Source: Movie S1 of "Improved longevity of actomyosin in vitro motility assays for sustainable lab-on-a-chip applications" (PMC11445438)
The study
Purified proteins from rabbit skeletal muscle, no cells. Heavy meromyosin (HMM, a myosin motor fragment) is adsorbed to TMCS-silanized glass in a small flow cell, and actin filaments are added with MgATP. The authors test which factors affect how such assays perform over hours, including oxygen, pH, evaporation and solution exchange.

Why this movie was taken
It is the first check, just after the first addition of assay solution, in the a45ii protocol: 45 mM ionic strength, glucose oxidase/glucose/catalase oxygen scavenger, open conventional flow cell kept on the microscope stage at about 24-26 °C. Actin filaments are labelled with rhodamine-phalloidin (shown in grey); HMM is unlabelled. Single-panel widefield fluorescence, 63x oil objective, 123 x 123 µm field, about 4.95 frames per second, played in real time; 100 frames, no printed clock or scale bar.

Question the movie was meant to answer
How do the actin filaments behave on the HMM surface at this time point: are they attached, what fraction moves, and how fast?

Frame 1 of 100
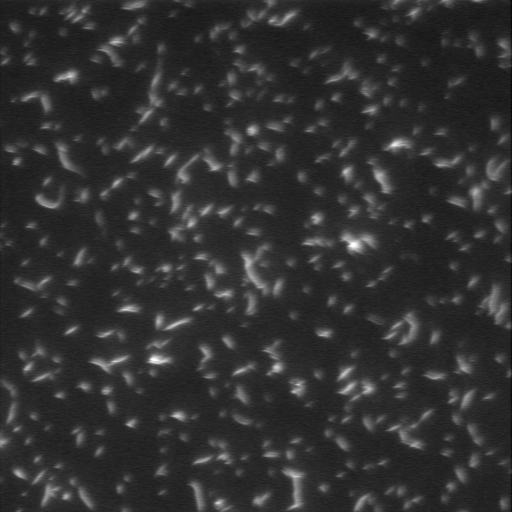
Surface-bound myosin motors are holding a dense population of actin filaments against the glass, and the assay asks whether they also drive them. The HMM, unlabelled here, is adsorbed to silanized glass; in earlier work on this surface HMM attaches mainly by its tail, leaving fluctuating heads that reach well above the glass [PMC3413815]. Each head binds a filament, swings as it releases phosphate and ADP, then detaches when a new MgATP binds. Because the heads are anchored, the filament slides, led by its pointed end, while other heads keep it from diffusing away. The low ionic strength (45 mM) strengthens the electrostatic actin-HMM attraction, and the oxygen scavenger limits photodamage. Which check this is remains open: the file's place in the numbered set fits the 4 h recording (Movie S2) at least as well as the first one, so the surface may not be fresh.

More than 300 rhodamine-phalloidin-labelled objects lie along the surface, as expected if HMM retains filaments along their length. Most are only a few micrometres long or near-punctate, with a few outlines reaching 10–16 µm, so shearing in handling or by motors has probably fragmented many. Hooked and bent filaments could reflect curved gliding paths or pinning by inactive heads, and the brightest clumps are probably overlapping filaments. One frame cannot show the moving fraction or speed; the smeared outlines could be gliding during exposure or optical blur.

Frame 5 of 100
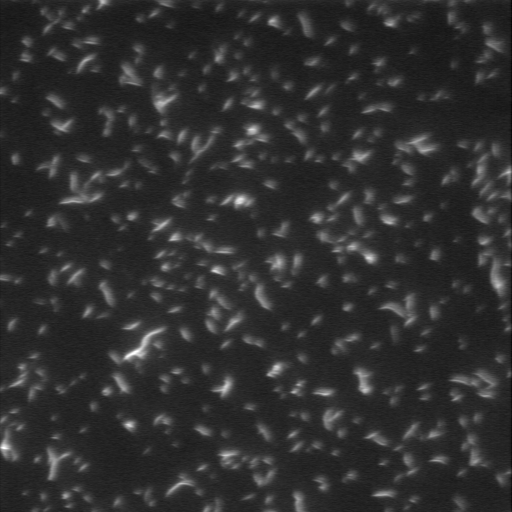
Working myosin heads are driving most of the filaments while holding them on the surface. Over about 0.8 s most filaments change position along their own axes, and neighbours head in different directions while a few dozen compact spots stay put, so flow or stage drift cannot explain it. Longer filaments that can be followed advance roughly 1.4–1.6 µm per frame, a rough speed of 7–8 µm/s, fast enough to suggest that MgATP is detaching heads promptly and few rigor-like heads are dragging. Surface density stays similar, with no obvious mass release.

The stationary spots are probably short actin pieces pinned by inactive heads, or aggregates. They are a minority of the several hundred objects on the surface, but more than an occasional defect. The brightest clump spreads into separate pieces while new bright overlaps form elsewhere, so these are mostly transient crossings rather than stable bundles. Many bends also shift with their filaments, favouring curved gliding over pinning, and movement during exposure probably contributes to the smearing.

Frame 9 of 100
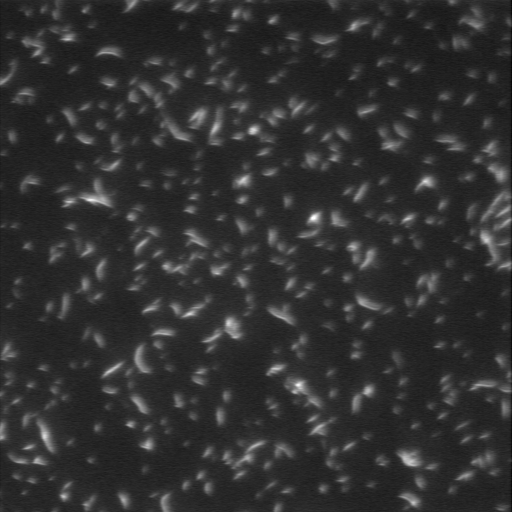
The HMM heads keep driving filaments at an almost constant rate, so the gliding looks like steady, processive transport by many heads at once rather than stop-and-go motion. One mid-length filament near the field centre advances about 6 µm along its gently curved axis in roughly 0.8 s with no visible pause, about 7.5–8 µm/s, which agrees with the earlier estimate. As individual heads turn over, enough others probably remain bound to hold and push it.

The bright S-shaped structure, which could pass for one long filament, resolves into three. A straight filament leaves first, down and to the left; what remains looks briefly like one long arc, then parts into a crescent that glides downward and a shorter piece that heads right. Breakage could look similar, but the brighter shared stretch and the different headings favour overlap, as expected for actin without added cross-linkers. Some lengths in the first note were therefore probably overestimated.

Compact spots remain in place while neighbours glide past, supporting local pinning or aggregates. Filament density shows no clear change.

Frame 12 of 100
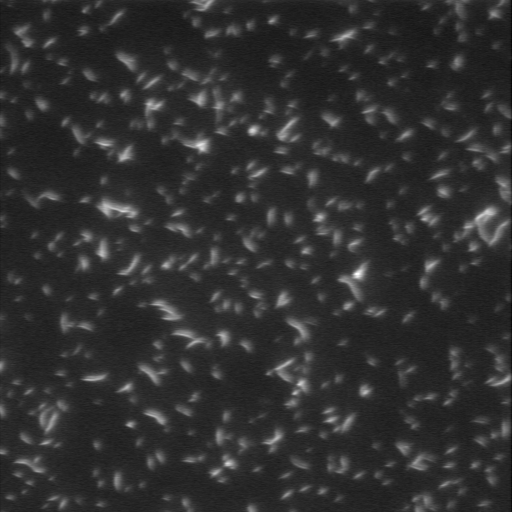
The HMM heads keep driving filaments without a visible pause, and this interval shows how a filament steers. A crescent-shaped filament in the lower left part of the field advances about 4–5 µm in 0.6 s, roughly 7–8 µm/s, and its tail passes through positions its body occupied earlier. That fits tip-led steering: thermal motion probably swings the short unbound leading end until the next head captures it, and the heads behind push the body along the path the tip has set. Opposing forces from pinned segments could also bend filaments, but this one keeps moving.

Some bright clumps disperse as their filaments separate, and two long filaments in the upper part of the field converge to make a new bright spot, which further supports transient crossings. By contrast, a compact spot just above the field centre and a few others hold position as neighbours pass, so immobile actin remains localized. Overall density shows no clear change.

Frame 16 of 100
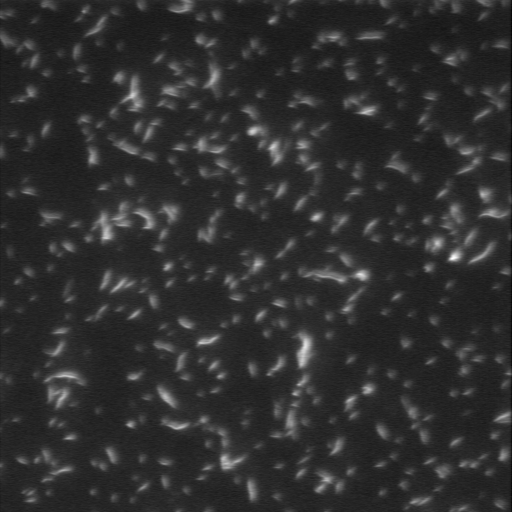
The HMM heads keep the filaments gliding, and filament crossings do not visibly halt most of them. Two short filaments in the lower left part of the field advance about 5.5–7 µm along their axes in 0.8 s, roughly 7–8 µm/s, within error of the earlier estimates. MgATP therefore still appears ample for rapid head detachment.

The loop near the right edge and the long arch left of centre both come apart into separately moving filaments, again favouring overlap over cross-linked bundles. The heads on silanized glass fluctuate tens of nanometres above the surface [PMC3413815], so one filament can probably ride over another.

One bright junction right of centre behaves differently. Actin arriving there draws into a compact core that stays within about 1 µm for the whole 0.8 s, close to a small spot already fixed beside it, while other filaments pass. A gliding filament would have gone 5–6 µm, so this actin has probably been caught, or is turning very tightly, rather than merely being crossed. The compact spot above centre also stays fixed; immobility remains local and overall density looks unchanged.

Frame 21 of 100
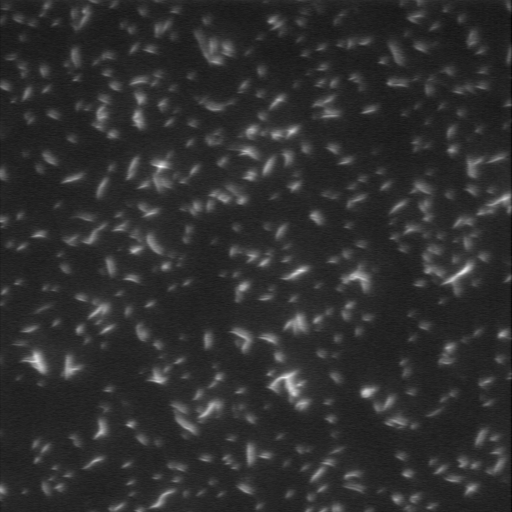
The HMM heads keep driving actin at essentially the same rate over this further second. A filament near the lower edge glides about 8 µm, nearly straight and without pausing, while one just below centre covers about 7.5 µm along a shallow arc. The two paths give roughly 7.5–8 µm/s. Similar advances from frame to frame suggest many short cycles averaging out, with little drag from rigor-like heads.

The bright junction right of centre brightens as another filament runs into it from the upper left, becomes round, then opens into a fork and loses its bright core. The core had kept its place within about 1 µm through most of this interval, time enough for free filaments to glide well past it. Successive crossings alone explain that poorly; actin held briefly, or turning tightly on one spot, and then pulled open by the heads fits better.

Compact spots above centre, left of centre and at lower right stay fixed as neighbours pass, so local immobilization still holds. Short filaments disperse, leaving a sparser patch near the centre, while others gather elsewhere; this fits redistribution by gliding in varied directions, with no clear net detachment.

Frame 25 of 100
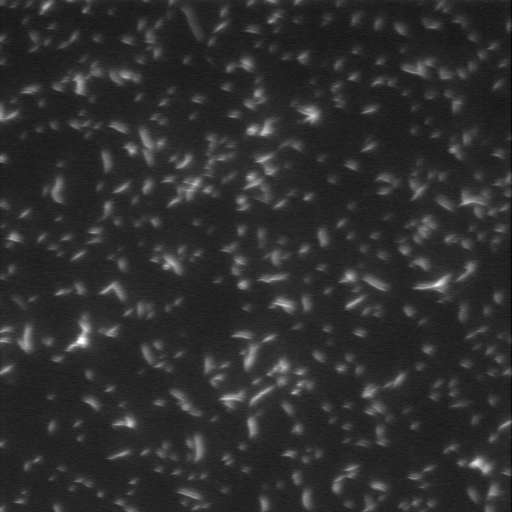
The HMM heads drive filaments at a similar rate in opposite directions. Below and left of centre, one short filament glides up about 6–6.5 µm while another glides down about 6 µm in the same 0.8 s, both roughly 7–8 µm/s. That excludes flow as the cause and fits heading being set by each filament's polarity: randomly oriented HMM can probably swivel to engage actin arriving from any direction.

The fork right of centre now comes apart. A filament about 7 µm long straightens and glides off to the right, another piece leaves downward, and a small spot stays behind, so the filaments that looked halted there were still intact and still drivable.

This interval also follows a crossing through. Two filaments left of centre meet as a V, overlap as an X and come out as an inverted V, each keeping its heading and covering about 6 µm. This strengthens the earlier conclusion that crossings neither bundle nor stop filaments. Another filament slides past the fixed spot left of centre without stalling, so that pinned actin or aggregate is not a strong obstacle. Density shows no clear change.

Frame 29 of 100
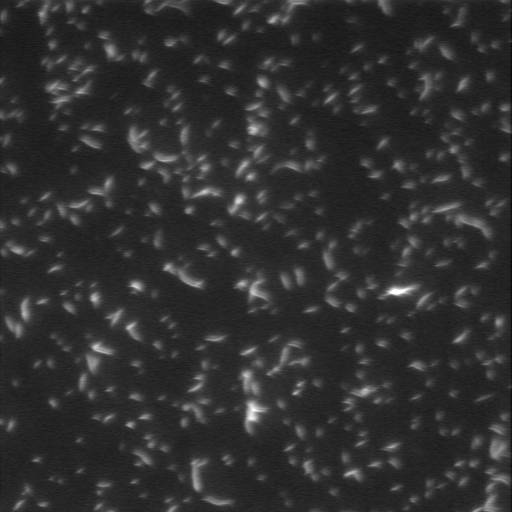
The HMM heads keep filaments gliding at an unchanged rate even when filaments meet head-on. Right of centre, two filaments approach along nearly one line, briefly look like a single filament about 17 µm long, then become a bright stretch roughly 9 µm long. This could pass for contraction, but each is probably being driven past the other by the heads beneath it, with overlap doubling the label; separation is still needed to confirm this.

A curved filament left of centre advances about 6 µm in 0.8 s, roughly 7–8 µm/s, while a compact piece behind it barely moves. Near another fixed spot just below and left of centre, a filament gliding toward it bends downward and crosses a second filament. The spot might have deflected its leading tip, but a thermally guided turn would look the same.

The bright cluster at lower left fans into separate filaments as another forms below centre, again favouring transient crossings. Density shows no clear change.

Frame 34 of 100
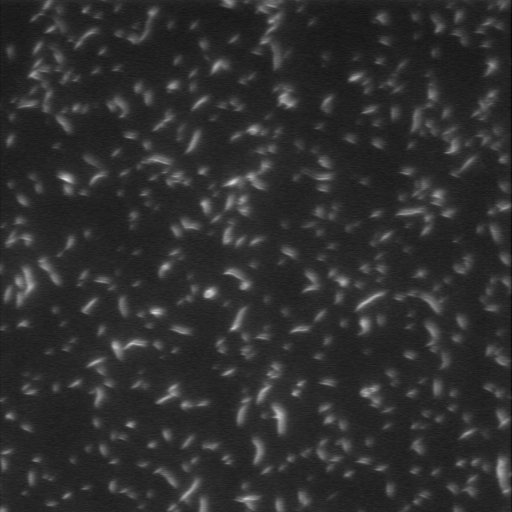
The HMM heads are still sliding actin rapidly, and the head-on meeting right of centre has now resolved. The bright stretch lengthens into an arch of roughly 18 µm, then parts into two filaments with a gap between them. Their centres end about 14 µm apart after a second, so each advanced roughly 7 µm. This confirms antiparallel passing and rules out contraction; the overlap is released with no sign of a lasting link.

The curved filament left of centre behaves differently. After about 0.4 s its leading end nearly stops and curls while its rear keeps coming, and by 0.8 s the filament has drawn into a compact bright spot, which holds its place for the last 0.2 s seen. Its tip may have been caught by an inactive head or surface defect, with the heads behind then buckling or coiling it; a spontaneous tight turn could look the same. Some compact spots may therefore be coiled filaments as well as short fragments. Other filaments keep gliding and density looks unchanged.

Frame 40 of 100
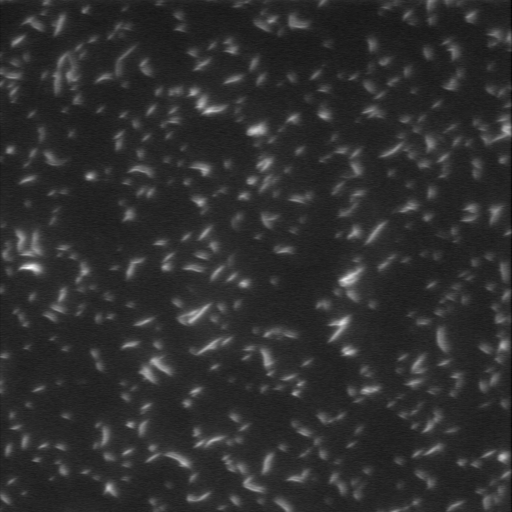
The HMM heads keep driving actin at an unchanged rate. A bent filament below the field centre straightens as it glides down about 10–11 µm in 1.2 s, a rough 8–9 µm/s. The two filaments that passed head-on right of centre also keep their headings, one curving downward and the other moving down and left to cross a third.

The curled filament left of centre opens into a hook within about 0.4 s, then into an elongated shape overlapping a neighbour, so it was compact for less than a second. The filament probably made a tight turn, or a briefly held tip came free and the heads pulled the coil open. Compactness alone is therefore poor evidence of lasting immobility.

The spot just beside it and another below centre do stay fixed. A filament also reaches and overlaps a bright spot right of centre, but whether it will clear it is not yet visible. Density shows no clear change.

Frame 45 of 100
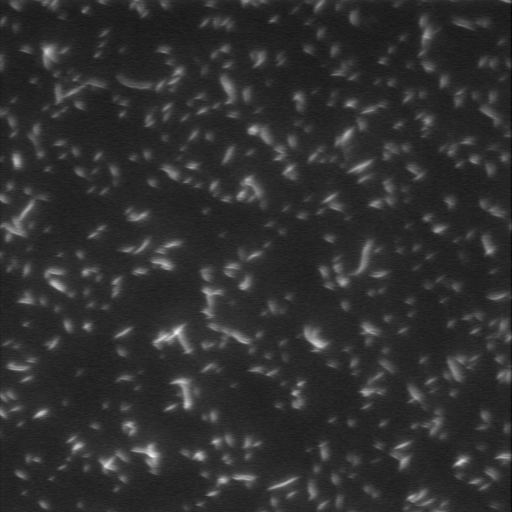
The HMM heads drive one filament through a sharp turn with no sign of stalling. In the upper left part of the field, a curved filament about 9 µm long heads downward, then swings its leading end toward the right; after 1 s its tail lies about where its tip began. It has therefore moved roughly one body length, about 9 µm/s, at the upper end of the range, which supports tip-led steering: heads probably captured the free tip at successive angles and those behind pushed the body along that track. Another filament right of centre glides downward about 7 µm in the same time.

The overlap at the bright spot right of centre has ended: the longer filament emerges on the far side and moves off to the right, while the spot remains dimmer in the same place. The filament slid past, leaving what is probably pinned actin or an aggregate behind. Left of centre, another filament glides in over a fixed spot there and overlaps it. The spots above and below centre also hold position. New bright junctions at lower left contain filaments still changing position, so they look like crossings. Density shows no clear change.

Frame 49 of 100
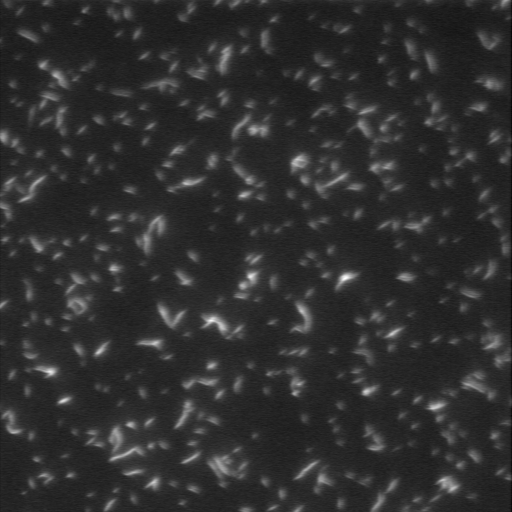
The HMM heads free a piece of actin that had been immobile since the start. Left of centre, the fixed spot that another filament had just overrun shifts, takes on an elongated shape and glides off down and to the right, leaving its site empty. Pinning here is therefore reversible: the few heads holding it probably let go, perhaps helped by the passing filament, though that contact may be coincidence.

Elsewhere, filaments still slide quickly in both directions at once. At lower left, one short filament moves up and to the right while another moves down and to the left, each covering about 6.5 µm in 0.8 s. That is roughly 8 µm/s, with no sign of rising drag or limiting MgATP. The bright junction left of the lower centre tightens, then splits into a V and a separate filament, confirming that it was a crossing. Just to its right, two filaments meet head to tail and briefly resemble one longer filament, probably by overlap again.

A filament gliding down on the right reaches the fixed spot there, bends over it and looks shorter and brighter; whether it clears is unresolved. Small rounded clusters form above centre and at left, either tight turns or chance overlaps. The spots above and below centre stay put, and density looks unchanged.

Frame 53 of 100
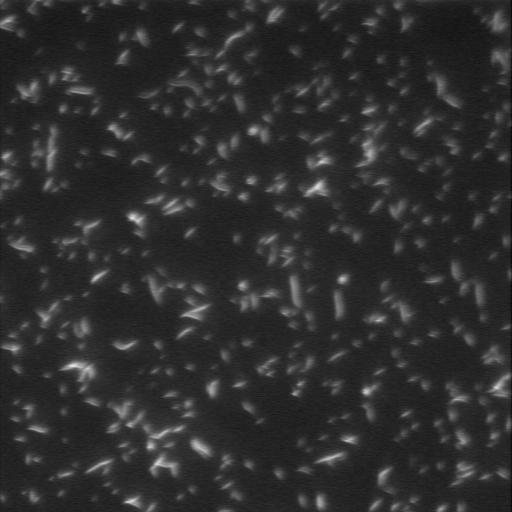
The HMM heads push the filament on the right past the immobile spot, answering the question left open last time. It slides off the spot while bending downward, straightens, and ends below it with a clear gap, its tip advancing about 1.8 µm per frame, roughly 8–9 µm/s. The compact spot remains, so it is probably pinned actin or an aggregate held by a few inactive heads, and it neither trapped nor visibly slowed this filament. It may have steered the turn, but a thermally guided tip would look the same. Just to the left, a hooked filament straightens and glides upward about 6 µm, again showing polarity-set direction.

The ring-like cluster at left opens into short, nearly parallel filaments that move down together, so chance overlap now looks likelier than one tightly turning filament. The head-to-tail pair at lower left also separates. Other compact spots above and below centre stay put, and density shows no clear change.

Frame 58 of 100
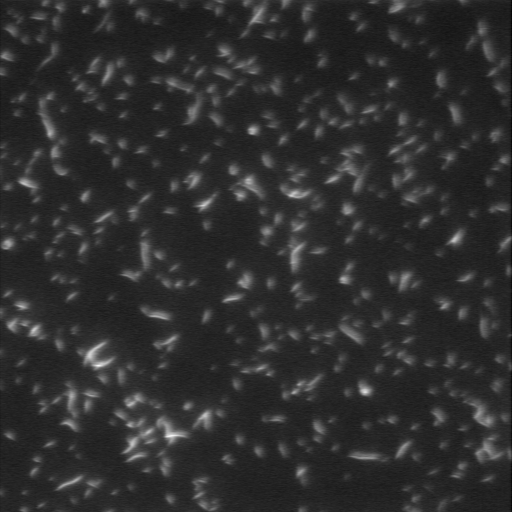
The HMM heads keep driving filaments with opposite headings through one another. At lower left, one filament glides left into the bright cluster while another moves right, each advancing about 8–9 µm in 1 s. Their meeting makes a C-shaped figure that could pass for one bent filament, but following its two arms points to separate filaments. Nearby, two filaments briefly join end to end as a long zigzag, then part within about 0.2 s, too soon for annealing to be likely.

The filament that cleared the fixed spot on the right glides on about 7.5 µm and curves toward the lower right. Its speed, within the earlier range, shows no lasting drag from that encounter, while the spot stays behind. Spots above centre and at lower right also persist as neighbours pass, consistent with local anchoring on an otherwise active surface. Density shows no clear change.

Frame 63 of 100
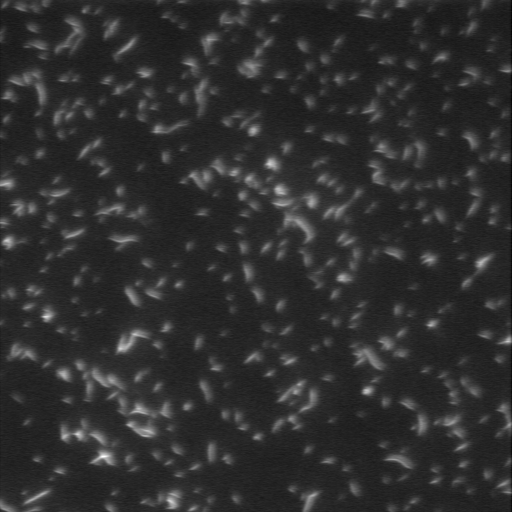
The HMM heads keep actin gliding at the same rate, and the C-shaped figure at lower left resolves as two crossing filaments. Within about 0.4 s its arms part: one piece bends downward while the other heads up and to the right, ruling out a single bent filament. The second piece then meets a filament arriving from the opposite side, brightens and makes little further progress. Antiparallel overlap is the likeliest reading, but brief snagging could look similar until they separate.

The compact spot just below centre comes apart. It splits as another filament glides into it, flares as the two overlap, then opens, with pieces gliding up and down and no spot left where it stood. Actin that had been held for several seconds is again being driven, so some pinning is reversible.

Just right of centre, another filament turns sharply. Its leading end swings up and right, then back up and left, and after 1 s its tail lies near where its tip began, which supports tip-led steering. Two filaments near the lower edge glide in opposite directions, about 8–8.5 µm each in that second, so MgATP still looks ample. Spots above centre, at far left and at lower right stay fixed, and density shows no clear change.

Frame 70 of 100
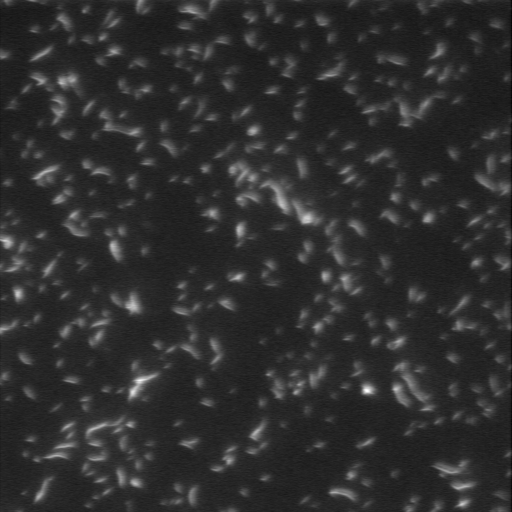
The HMM heads keep driving filaments at an unchanged rate. A short filament left of and below centre glides upward about 11–12 µm in 1.4 s, roughly 8 µm/s in nearly even steps. Heads are therefore still cycling fast, with no sign of limiting MgATP or growing rigor drag.

At lower left, the hooked bright overlap that might have been a snag first tightens into a knot, then spreads within about a second into several short, nearly parallel filaments that move upward. Some of them draw together again into a new knot further up. It was therefore several filaments crossing at a slowed or crowded spot rather than one coiled filament or a lasting trap, although crowding prevents following each one. Below it, filaments line up as an S that looks like one long filament; its lower arm heads down and left while the upper part moves up and to the right, leaving a gap. Breakage could look similar, but the opposite travel favours overlap.

Spots above centre, at far left and at lower right stay fixed, and density shows no clear change.

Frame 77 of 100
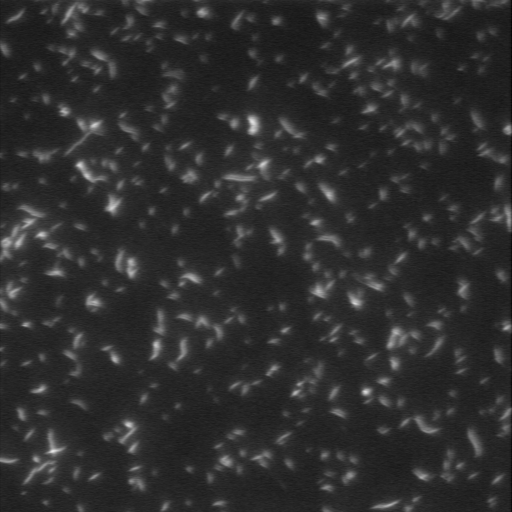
The HMM heads carry filaments out of their overlaps and keep them on separate tracks at an unchanged rate. At lower left, the bright Y-shaped junction opens within about 0.4 s into two filaments. They then glide upward and to the right, nearly alongside each other, each covering about 10–11 µm in 1.4 s. That is roughly 7–8 µm/s, still with no sign of limiting MgATP.

Above that junction, a filament heading down meets one heading up. They form an X, look briefly like a closed ring, and within about 0.2 s lie as two bodies side by side. One tightly coiled filament could make a similar ring, but the sequence favours antiparallel passing. The stepped bright chain near the centre also breaks up into short filaments, so it was an alignment rather than one long filament.

Right of centre, the spot that filaments had passed over for many seconds draws out among crossing filaments, and its site then lies clear. Its actin has probably been released and carried off, though the crowd hides the moment. A filament appears to glide down onto the fixed spot above centre, making it longer and brighter; whether it clears is unresolved. The lower-right spot is still present, and density shows no clear change.

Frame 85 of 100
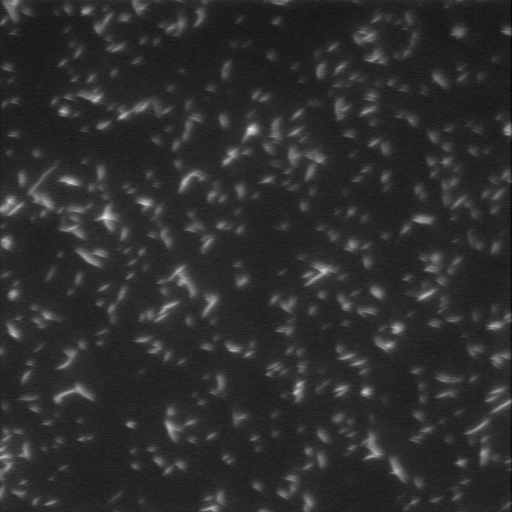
The HMM heads push a long filament at an ordinary speed, not faster than its shorter neighbours. In the upper left part of the field, a straight, thin filament about 9–10 µm long leaves a bright crossing and glides down and to the left along its own axis. It advances about 11 µm in 1.6 s, roughly 6.5–7 µm/s, in even steps without a visible pause. Extra length brings extra driving heads but also more chances to meet a rigor-like one, so near-average sliding over this length suggests that such heads are sparse along its path.

Just below it, a hooked filament briefly joins a bright star-shaped junction, shortens into a thick bright stretch, then lengthens and bends downward as another piece leaves. Antiparallel overlap is likelier than contraction. A star is present near the same place again at the end, but its shape opened in between, so this is probably a new crossing rather than anchored actin.

The filament on the fixed spot above centre bends off to the right and leaves within about half a second, so it cleared it. That spot and the lower-right one remain, and density shows no clear change.

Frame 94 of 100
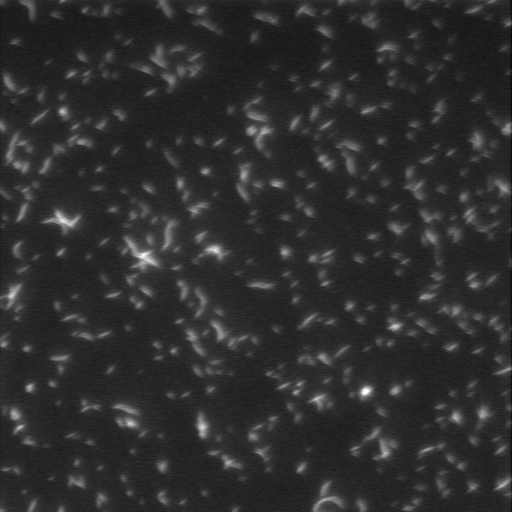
The HMM heads drive two filaments in tandem, which for a time pass for one arched filament. At lower left, two filaments meet in an arch with a brighter overlap. The pair straightens as it glides right and slightly down some 13 µm in 1.8 s, roughly 7 µm/s and with no visible pause. Near the fixed spot there its outline parts: a leading piece runs onto the spot and brightens, while the longer one continues alongside. The straightening may therefore owe as much to the pair sliding along each other as to heads pushing one body around its bend.

The star-shaped junction left of centre has gone, leaving its site nearly clear, which supports a crossing rather than anchored actin. A filament from near that site glides down and right into a new bright junction, while the crowd at the left edge disperses as another star forms nearby. Those new junctions have yet to resolve.

Small spots above centre, at upper left, at the right edge and at lower right stay fixed. The lower-right one is brighter, perhaps from passing actin or added capture. Near the lower edge, an arch appears that could be one tight turn or overlapping filaments. Density shows no clear change.

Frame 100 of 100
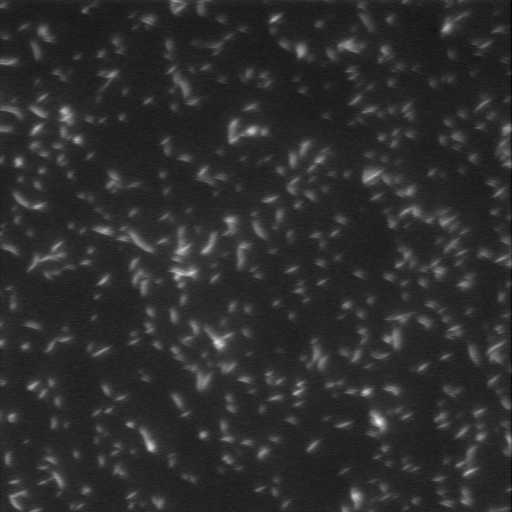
The HMM heads are still driving most of the retained actin. At lower left, the longer of the paired filaments turns downward past the fixed spot, behind the leading piece, its centre shifting about 9 µm in 1.2 s. In the last 0.4 s the outline's front brightens and barely advances while its rear catches up, probably because the two overlap, though a brief snag could look the same.

Both star-shaped junctions on the left come apart, confirming crossings. At the one nearer the centre, a curved filament heading down appears to bend its leading end left, overlap others and emerge going left and upward. The lower-right fixed spot dims soon after its bright phase, so passing actin explains that better than lasting capture. The arch at the lower edge reaches the field boundary unresolved, and a hooked filament now lies against the fixed spot above centre.

Over 20 s, filaments glide at a median of about 6.5 µm/s, mostly 5–8, with no slowing. About 50 sites are immobile at a time among roughly 340 objects; some hold throughout, others are captured or let go. Total label falls about a tenth while fixed spots dim similarly and object numbers hold, which fits bleaching rather than detachment. The surface behaves as motile and MgATP-replete, but the movie cannot show how long that lasts.

